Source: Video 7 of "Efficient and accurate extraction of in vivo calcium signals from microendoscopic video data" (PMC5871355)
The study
The authors present CNMF-E, a matrix factorization method that models one-photon microendoscope video as background plus single-neuron signals plus noise, and test it on simulated data and recordings from several mouse brain areas.

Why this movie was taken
It shows the method applied to prefrontal cortex of an adult male wild-type mouse freely exploring an empty novel chamber. Neurons express the calcium sensor GCaMP6s (AAV, CaMKIIa promoter; brighter when calcium rises), imaged through an implanted 1 mm GRIN lens at 15 Hz for 10 min, motion corrected. Six panels show the same field. Top: raw data; raw minus estimated background (x5); residual after also removing the denoised neural signals (x5). Bottom: estimated background; denoised neural signals (x5); demixed signals, with neurons in pseudocolours. In the first five panels colour codes intensity (blue low, yellow high); in the demixed panel, hue only labels neurons. Printed clock: 0.07 to 598.87 s. No scale bar.

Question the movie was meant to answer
When the recording is separated into these parts, what appears in each panel, and how does each change over time?

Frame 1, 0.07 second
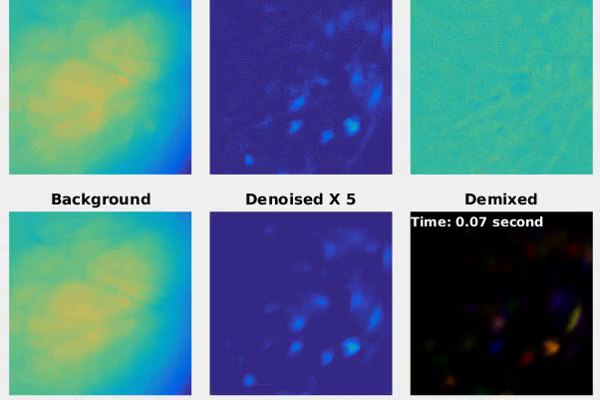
The system is a population of prefrontal neurons, probably mostly excitatory pyramidal cells given the CaMKIIa promoter, in a mouse exploring a new chamber. When such a neuron fires, calcium enters through voltage-gated channels and binds GCaMP6s, which brightens within a few hundred milliseconds and, in other work, fades over a second or more, so each flash is a slow, smoothed report of spiking. One-photon light also excites out-of-focus cells and neuropil, whose summed fluorescence covers the focused somata. The experiment asks whether each neuron's activity can be separated from that shared glow.

At the start, activity is sparse. The raw field is almost indistinguishable from the estimated background, a broad haze crossed by a darker line that is probably a blood vessel absorbing light. With the haze removed, around a dozen or more soma-sized patches show modestly raised calcium, clustered in one half of the field. One compact neuron is strongest, and an elongated neighbour is also active; the demixed panel assigns them to separate cells. Their calcium may reflect spikes fired before recording began. The residual is nearly flat, with only faint streaks and patches, so the model accounts for most of the cellular signal at this instant.

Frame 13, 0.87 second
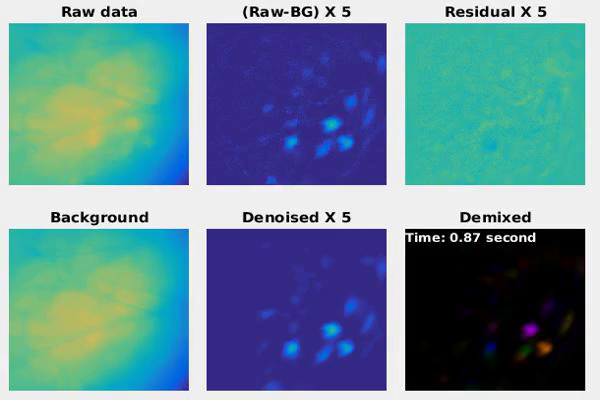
A different subset of neurons now carries the most calcium: within 0.8 s, a cell that was not detectably active has become one of the brightest, probably after a short burst of spikes. Its transient is strong enough to show in the raw data as a local bright spot that is absent from the estimated background, so the model has assigned that light to the cell rather than to the shared glow. A nearby soma has also brightened, and a second source appears against a neighbour that was already active; the demixed panel gives the two touching sources separate labels.

Meanwhile the elongated neuron and several fainter cells have dimmed, consistent with calcium clearance and slow GCaMP6s unbinding, while the initially strongest neuron stays bright. Neighbours therefore rise and fall independently over a nearly unchanged background. The residual dips slightly at the brightened soma, so the denoised signal probably overshoots the data there.

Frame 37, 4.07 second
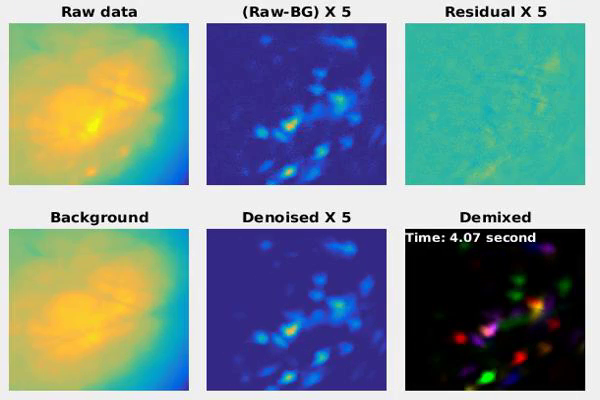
The network has moved into a broader bout of activity: the shared glow jumps within about 1.2 s, is highest at 2.07 s and then eases, while individual neurons join in sequence and their summed signal is still climbing at 4.07 s. The glow probably sums calcium in neuropil and out-of-focus cells; in striatal cholinergic neurons, neuropil calcium also leads that of the somata (PMC6338468). But the step is largest where the field was already brightest, and it comes just after recording starts, so a change in illumination could contribute.

A central group of touching sources brightens first, peaks near 2.9 s and then begins to dim. A soma near the field edge becomes strong between about 2.1 and 2.9 s, and a cluster beside the vessel keeps brightening to 4.07 s, when two nearby cells also join. Meanwhile, the brightest neuron at 0.87 s has gone and another has dimmed to less than half, so the active ensemble has turned over rather than simply grown.

CNMF-E assigns the global rise to background and these local transients to separate, partly overlapping neurons. Faint residual patches near the vessel-side cluster suggest some local signal remains unmodelled.

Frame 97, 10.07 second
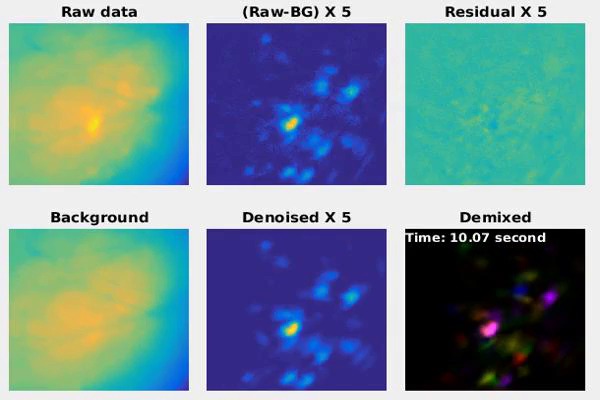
The broad bout has subsided, but not as a uniform decay. The shared glow falls until about 6.9 s, partly recovers near 8.1 s and is lower again by 10.07 s, while single neurons follow their own courses. The vessel-side cluster dims and is largely gone by the end, replaced by two or three nearby cells.

The soma at the field edge stays bright until 8.87 s, then fades within about 1.2 s. Several seconds at that level probably needs repeated spiking, since one brief burst would have decayed sooner. Its demixed hue shifts gradually, suggesting that an overlapping second neuron carries part of the later signal.

The central group dims, flickers up near 8.1 s, then becomes the strongest source at 10.07 s, probably after a fresh burst. It brightens while the background falls, so its signal is not simply leaked glow. Small residual patches around it suggest an imperfect local fit.

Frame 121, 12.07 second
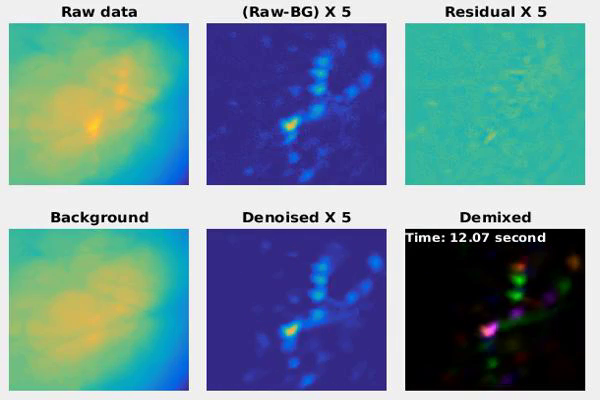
The active ensemble reorganises again, this time into neurons that appear to be recruited together. At 10.87 s most cells active at 10.07 s persist or fade, with the central group still strongest. By 12.07 s four soma-sized sources form a file leading toward that group, and a second, fainter arc has appeared nearby, while several cells on the other side of the group have dimmed. The file also shows in the raw data but not in the estimated background, which falls slightly, so these rises are local.

Shared input could drive such joint firing. The patches look too large for dendritic swellings, but a thin process-like component extends from the central group and may be a dendrite. Still, sources lined up near the vessel-like line could partly reflect tissue movement or a focus shift: the residual gains fine streaks there. A positive residual at the central group means the model underestimates its signal as it dims.

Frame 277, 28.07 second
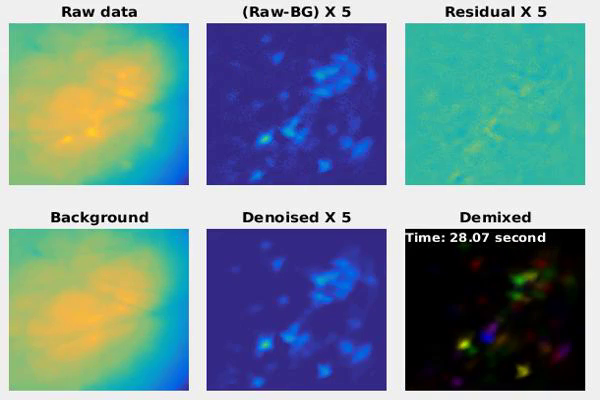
The population passes through a chain of small ensembles, quietens, then enters a second broad bout opened by one intense burst. The four-cell file is largely gone by 14.87 s, while the arc strengthens and stays active to about 16.87 s, so the two are separately driven. The arc persists with a nearly flat residual, which favours neural activity over movement there. The process-like component fades with the arc, by 20.07 s. Cells near the field edge light up in turn.

The central group remains strong until about 22 s, its demixed hue shifting repeatedly, probably as overlapping neurons alternate. By 24.87 s activity is weak nearly everywhere, consistent with calcium clearance once firing slows.

At 26.87 s a compact neuron touching the central group far outshines the rest, having risen about eightfold in 0.8 s, probably in a strong spike burst; by 28.07 s it has fallen to a third, as calcium clears. Over those 1.2 s a cluster beside the vessel nearly triples, as scattered cells join, while the shared glow, already raised, stays level. The cluster therefore does not simply mirror the glow. Common input could recruit it, though behaviour is not shown. Residual streaks return centrally, so the fit is imperfect.

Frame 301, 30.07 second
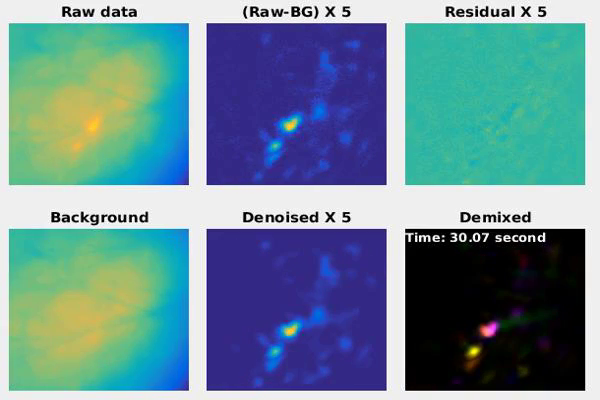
The second bout collapses from broad participation into a few strongly active neurons. The vessel-side cluster dims first, losing about three quarters of its signal within 0.8 s. The shared glow falls over the same period and is lower again by 30.07 s, when most scattered cells near the field edge have also faded. Cluster and glow decline together here, so this phase alone does not separate them.

The central group runs the other way: its dominant label changes by 28.87 s, and the newly dominant sources keep brightening to 30.07 s, probably through sustained or repeated spiking. A soma beside the group also becomes strong by 30.07 s. It lies about one cell width from the neuron bright at 28.07 s, which has nearly vanished by then, so despite the similar hue it is probably a neighbour. Both rises stand out in the raw data as the background drops.

The process-like component returns faintly, but it is clearer in the denoised signal than in the background-subtracted data, and slightly negative residual patches lie nearby, so the model may overestimate it.

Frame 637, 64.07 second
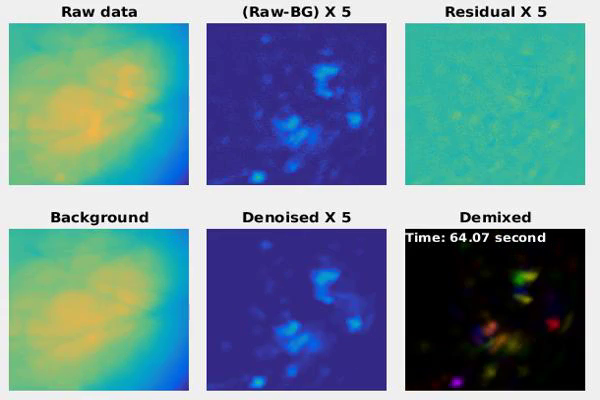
The network lights up broadly again, then passes through a string of briefer recruitments built partly from the same cells. At 36.07 s the shared glow is higher than at 30.07 s and the vessel-side cluster has lit up with several neighbours. The central group remains active but weaker; the soma beside it at 30.07 s is nearly silent, and the neighbour that was bright at 28.07 s has returned instead. Residual patches near both groups show that the fit misses some signal when many cells are active.

By 40.87 s that neighbour has faded, the glow is almost back to its 30.07 s level, and the compact neuron that burst at 26.87 s leads again, as it does at 54.87 s. Between these, activity is weaker, with small, changing sets of cells at 46.87 and 58.07 s; touching central sources burst near 62.9 s.

At 64.07 s the vessel-side cluster is strong again. One soma near the field margin was also bright at 40.87 and 58.07 s, and another at 52.07 s, so the same cells recur in different combinations. Shared input with shifting membership could explain this.

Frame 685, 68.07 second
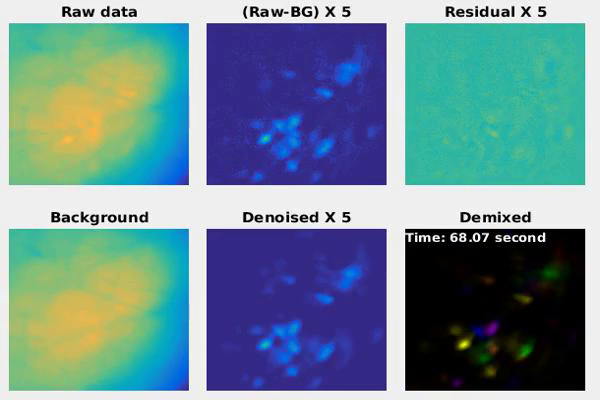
The network passes through a brief lull and then recruits a largely new ensemble. The vessel-side cluster is already dimming by 64.87 s, while the central group narrows to one bright soma-sized core. By 66.07 s the shared glow is lower and only a few cells stay active, consistent with calcium clearing as firing slows.

By 66.87 s the glow has recovered, the central source has brightened again and a broad source beyond the vessel-side cluster has strengthened. Its blurred outline may mean a slightly out-of-focus cell or several overlapping ones. By 68.07 s a ring of differently labelled somata has lit up around the centre. The strongest also stands out in the raw data but not in the background, so its rise is local.

Glow recovery precedes the ring, perhaps because shared input recruits these cells. Most of the vessel-side cluster stays weak, however, so its earlier pairing with high glow is not fixed. A small positive residual near the ring suggests some missed signal.

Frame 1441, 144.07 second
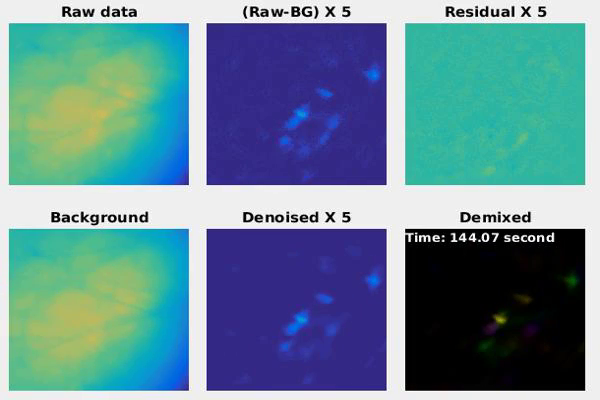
The population settles into a sparser regime, with small ensembles built partly from recurring cells and punctuated by one neuron's intense bursts. The shared glow has fallen by 80.87 s and does not regain its 68 s level, while the ring of somata gives way to other cells.

The compact neuron that burst at 26.87 s far outshines all others at 88.87, 118.87 and 132.07 s and is strong at 96.87 s, probably in spike bursts. At 118.87 s it goes from undetectable to full scale within 0.8 s and drops to under a third within another 1.2 s. It stands out in the raw data but not in the background, although residual streaks around it show an imperfect fit. At 132.07 s an overlapping neighbour shares the peak.

Another central neuron is active at 94.07, 106.07 and 144.07 s; one beside it is strong at 80.87 and 118.87 s. At 94.07 s the process-like component also appears faintly in the background-subtracted data, so it is probably a real neurite rather than only model overestimation, as I suggested earlier.

By 144.07 s a weak loop of cells remains. Its far side is fainter in the denoised signal than in the data, leaving a positive residual, so some activity there is missed.

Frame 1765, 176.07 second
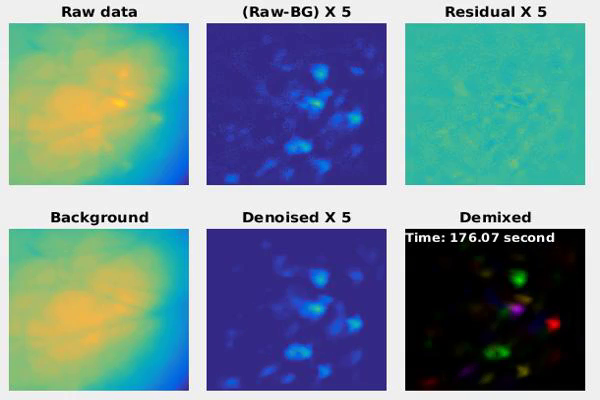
The sparse regime gives way to several short recruitments separated by lulls. The central neuron of the loop is still active at 148.87 s as the far side fades; by 154.87 s, many scattered cells carry weak calcium. At 158.87 s a soma near the field margin far outshines the rest, and by 160.07 s two touching, separately labelled central sources have taken over while it dims, each probably after a strong burst. By 166.07 s these have largely faded and the shared glow is lower, consistent with calcium clearing as firing slows.

At 168.07 s the compact central neuron of 118.87 s bursts again under the same label, and by 170.87 s it is gone. The glow is higher then than at 160.07 s, yet individual cells are only modestly active, so glow does not predict how strongly in-focus neurons fire. By 176.07 s it is slightly higher still, and a few well-separated somata are strong. Several show in the raw data but not in the background, so their rises are local. Negative residual streaks beside the vessel-like line suggest the model overestimates the source there, or that tissue moved slightly.

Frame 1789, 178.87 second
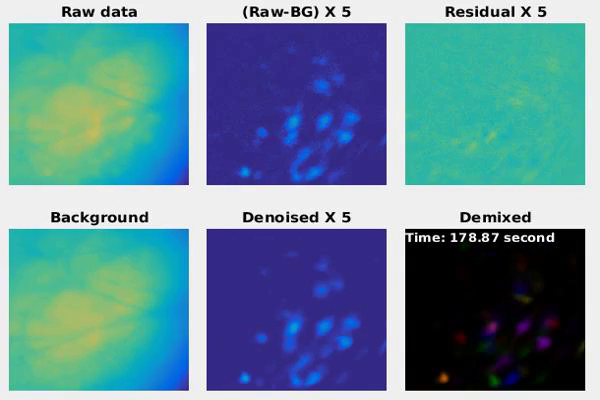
This high-glow episode peaks and hands over to a different, weaker ensemble within about 3 s. At 176.87 s the shared glow is still high: a neuron near the centre has become one of the brightest, several overlapping sources brighten beside it, and a second label joins the upper soma. The dominant label beside the vessel-like line also changes, so a neighbouring cell probably takes over there.

By 178.07 s the glow has fallen and that central neuron is no longer visible. Loss within 1.2 s is quick for GCaMP6s, so a small focus shift or tissue movement may contribute; the patchy residual at 176.87 s would fit either that or many overlapping cells. Two other somata become strongest as the glow falls, so their rises are not leaked background.

By 178.87 s both have dimmed, consistent with calcium clearing, while another soma and a curved row of cells nearer the margin have brightened. Small positive residual patches suggest some local activity is still missed.

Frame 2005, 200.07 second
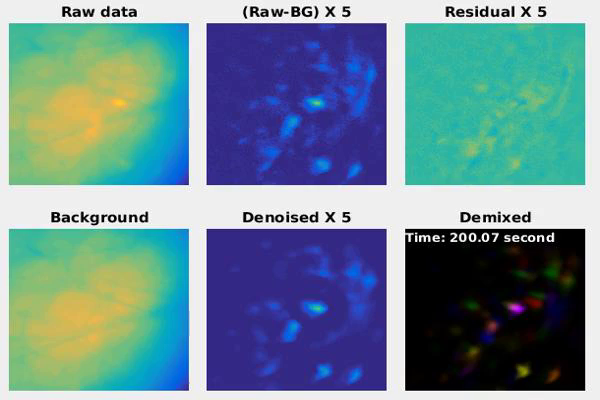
The population peaks locally, falls nearly quiet, then changes abruptly to another set of cells. At 182.07 s the shared glow has risen and two neighbouring central neurons carry strong calcium, visible in the raw data. A sharp positive residual at one, flanked by negative streaks, shows that the model underestimates its transient or that tissue shifted slightly. The central group is still bright at 186.07 s under changed dominant labels, then weakens by 190.07 s although the glow is no lower, consistent with slowed firing and calcium clearance in those cells alone.

By 196.87 s a chain of separately labelled sources links the central group to cells by the vessel-like line. Its nearly flat residual favours neural recruitment over movement. Between 198.87 and 200.07 s the active pattern is replaced far more completely than is usual between neighbouring samples: the strongest source disappears altogether, a vessel-side neuron leads, and positive residual patches spread across the field. GCaMP6s seldom clears so fully in 1.2 s, so two stretches of recording may have been joined here; a rapid network switch is the alternative. A diffuse marginal arc also appears, but its curved residual leaves open whether it reflects cells, neuropil or a focus shift.

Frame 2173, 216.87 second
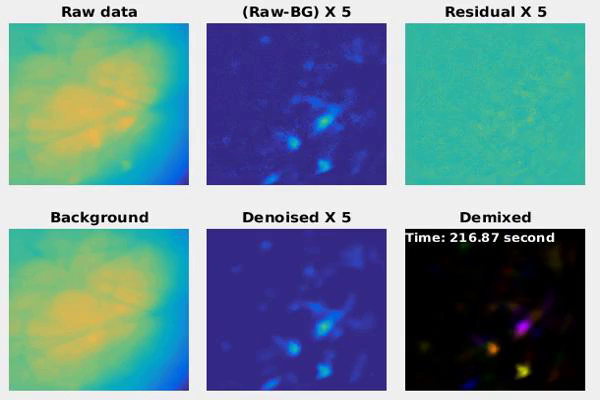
The shared glow steps up to its highest level yet at 200.87 s, within 0.8 s, and then decays over about 10 s, while local activity follows its own course. At the peak hardly any in-focus cell is strong. The step resembles the one just after recording began, about 199 s earlier, and is again largest where the field is brightest. A restart of acquisition or illumination is therefore a real alternative to a burst of neuropil calcium.

At 202.87 s a soma at the field edge has become the strongest source, probably after a burst, while the vessel-side neuron that led at 200 s is no longer prominent. The diffuse marginal arc and its curved residual are gone too. By 208.87 s the glow is much lower, yet many separate somata carry modest calcium. The edge neuron stays active, though dimmer, to about 213 s, which suggests continued spiking. Another marginal soma, active at 200 s, becomes strong again by 208.87 s and is still bright at the end.

At 216.87 s a central neuron dominates. A thin extension from it also appears in the background-subtracted data, but its outer part carries another label, so it may be a dendrite or belong to a neighbour. The residual is nearly flat.

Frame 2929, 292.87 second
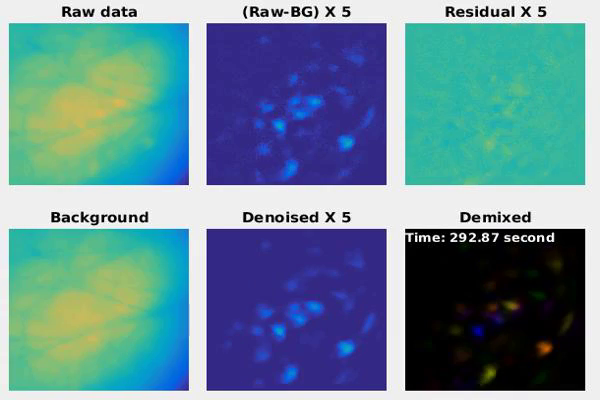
The population works at a modest glow, alternating sparse spells with short, wide recruitments. Around 226 s many somata carry calcium together, several strongly, although the shared glow does not rise. By 230.07 s the central neuron that dominated at 216.87 s has given way to a differently labelled neighbour nearer the vessel-like line and to cells toward the margin; by 242.07 s calcium is mostly weak.

One central neuron is active then and again at 268.07 and 280.07 s, so it recurs while its partners change. The compact neuron that burst at 118.87 and 168.07 s does so again at 266.07 s under the same label and outshines the rest. At 254.87 and 268.07 s, and more widely at 278.07 s, separate somata are active over an ordinary glow, again separating local firing from glow. Most have faded by 280.07 s, consistent with clearance, leaving a blurred cluster, probably overlapping or out-of-focus cells. Another set, arranged in an arc, lights up at 286.87 s.

By 292.87 s a compact central group is active over a lower glow. A soma toward the margin, bright at 280.07 s and silent from 282 to 291 s, is bright again through renewed spiking. Weak residual patches near the group suggest a poorer fit there.

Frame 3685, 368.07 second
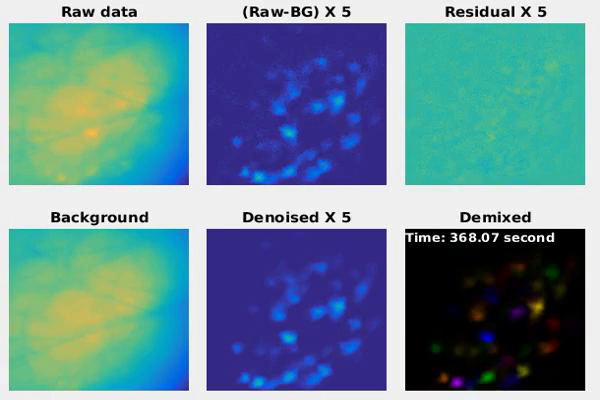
The population keeps cycling through small ensembles, with repeated wide recruitments that change the shared glow little. A soma near the field edge bursts at 298.87 s. A loop of overlapping cells is active at 304.87 s, nearly silent at 318.07 s and active again in a similar pattern at 356.07 s, so it probably forms a loosely coupled group with common input.

At 318.07 s activity narrows to a file of elongated sources by a vessel-like line and a few cells near the margin. A positive residual streak beside the file means that the model misses signal there or that tissue shifted slightly. At 332.87 s the compact central neuron of 266.07 s bursts again and far outshines the rest, while about two dozen other cells carry calcium over an ordinary glow. At 342.87 s one neuron by the vessel-like line leads, with the field-edge soma close behind; both probably fired bursts, and the leader stands out in the raw data but not in the background.

That edge soma is bright again about 352–356 s, in another wide recruitment, and at 368.07 s, under the same label; it falls silent between, so its spiking is renewed. By 368.07 s about twenty separately labelled cells carry calcium. The residual is nearly flat, so many active cells do not by themselves spoil the fit.

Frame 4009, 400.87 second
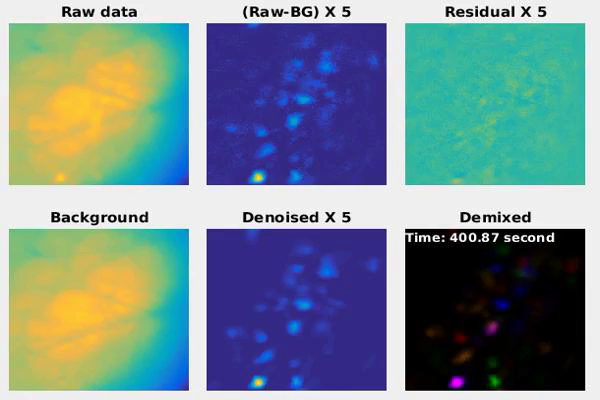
The population cycles through small ensembles over a modest glow, then changes abruptly and the glow steps up. By 374.07 s the many cells active at 368 s have mostly faded, leaving chiefly two adjacent central neurons. Many scattered cells are active again at 378.87 s, giving way by 384.87 s to a chain of touching cells toward the margin and a separate central soma. The central pair returns under the same labels at 394.87 s, after neither led at 384.87 or 390.07 s, so these neurons probably share input.

Between 398.87 and 400.07 s most of the active pattern is replaced: the field-edge soma of 368.07 s goes from silent to by far the strongest, with several central cells. Only then does the shared glow rise steeply, by 400.87 s. This is the third such step, each about 1–2 s after 0, 200 and 400 s, and none of similar size occurs elsewhere. Such regularity points to restarted acquisition or illumination, or a scheduled event, more than to spontaneous neuropil calcium. The edge soma stands out in the raw data but not in the background, while most other cells are only modestly active. A positive residual at that soma and diffuse patches centrally show that the fit misses some signal.

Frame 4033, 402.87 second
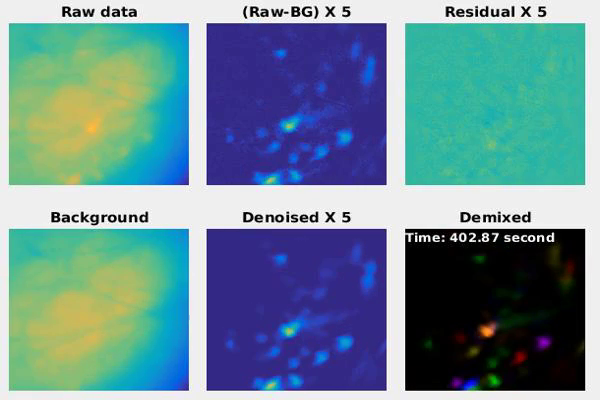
The high glow collapses quickly while activity passes to different neurons. The shared glow loses over a third of its step by 402.07 s, then falls more slowly. Clearing calcium in neuropil and out-of-focus cells would do this, but after a step that recurs every 200 s an illumination or bleaching transient could too; the vessel-like lines stay in place. The field-edge soma dims with it and most scattered cells fade, but a central source under a new dominant label becomes the strongest, and a soma toward the margin also brightens. The central source stays bright to 402.87 s, probably through sustained or repeated spiking, and stands out in the raw data but not in the falling background. These rises against a falling glow must be local.

By then a second wave has joined: a differently labelled neuron touching the field-edge soma becomes strong, and a separate soma brightens near the margin. A process-like component beside the central source carries its own label, so it may belong to another cell. The residual is flatter than at 400.87 s, with small patches near the central source.

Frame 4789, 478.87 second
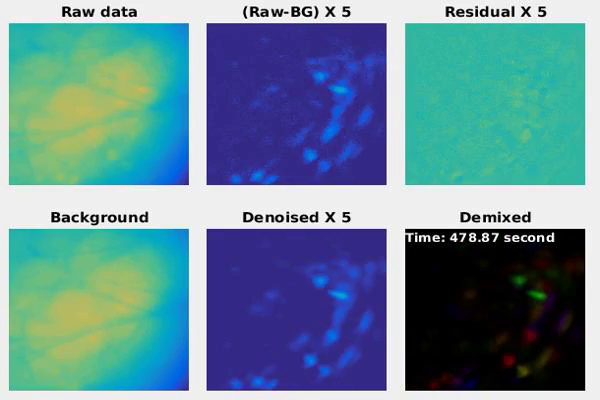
The population stays lively for several seconds, then settles into a sparse regime of small, changing ensembles, interrupted by a few very strong transients, and ends with a broader but weaker arc of cells. Central and field-edge neurons keep taking turns to about 408 s. At 412.87 s the compact central neuron that burst at 332.87 s does so again under the same label, and by 416.07 s scattered somata carry moderate calcium; by 428.07 s the activity is weaker and mainly on the far side of the vessel-like line. At 440.87 s the same compact neuron far outshines the rest, probably after an intense burst. It overlaps the source that led at 402.87 s but carries another label, so that source is probably a neighbour. It stands out in the raw data but not in the background, and mixed residual patches show an imperfect fit.

By 466.07 s only a few separate cells remain. The central neuron that led at 216.87 s bursts at 472.07 s and has largely faded by 478.87 s. One soma toward the margin persists under the same label, when differently labelled sources form the arc. Shared input could recruit them, but residual patches along the arc, and a narrow bright source beside the vessel-like line, leave room for slight tissue movement or a focus shift.

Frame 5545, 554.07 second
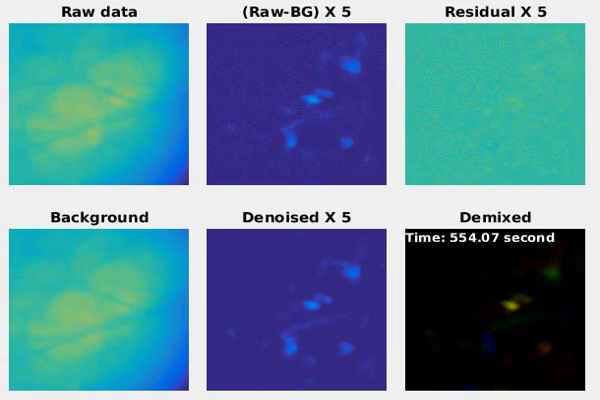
The population continues in its sparse regime, with wider recruitments that differ in their relation to the shared glow. By 490.87 s the arc has mostly faded and the glow has dropped, leaving a few cells. The narrow source beside the vessel-like line nearly fades, then returns under the same label at 504.07 s over a nearly flat residual, so it is probably a neuron rather than the movement I left open earlier.

At 516.87 s several separate somata are strong although the glow has fallen, led by a differently labelled neighbour of that source, probably after a burst; it stands out in the raw data but not in the background. At 526.07 s the compact central neuron of 440.87 s bursts again and far outshines the rest, from undetectable about a second earlier. At 542.07 s the glow is higher than at 516.87 s, yet many cells carry only moderate calcium.

By 554.07 s glow and activity have fallen. A central source active at 516.87 s recurs weakly under the same label. The upper soma, seen at 490.87 and 528.87 s, now has a different label, so overlapping neurons probably alternate there. Its curved extension is clearer in the denoised signal than in the data, so the model may overestimate it.

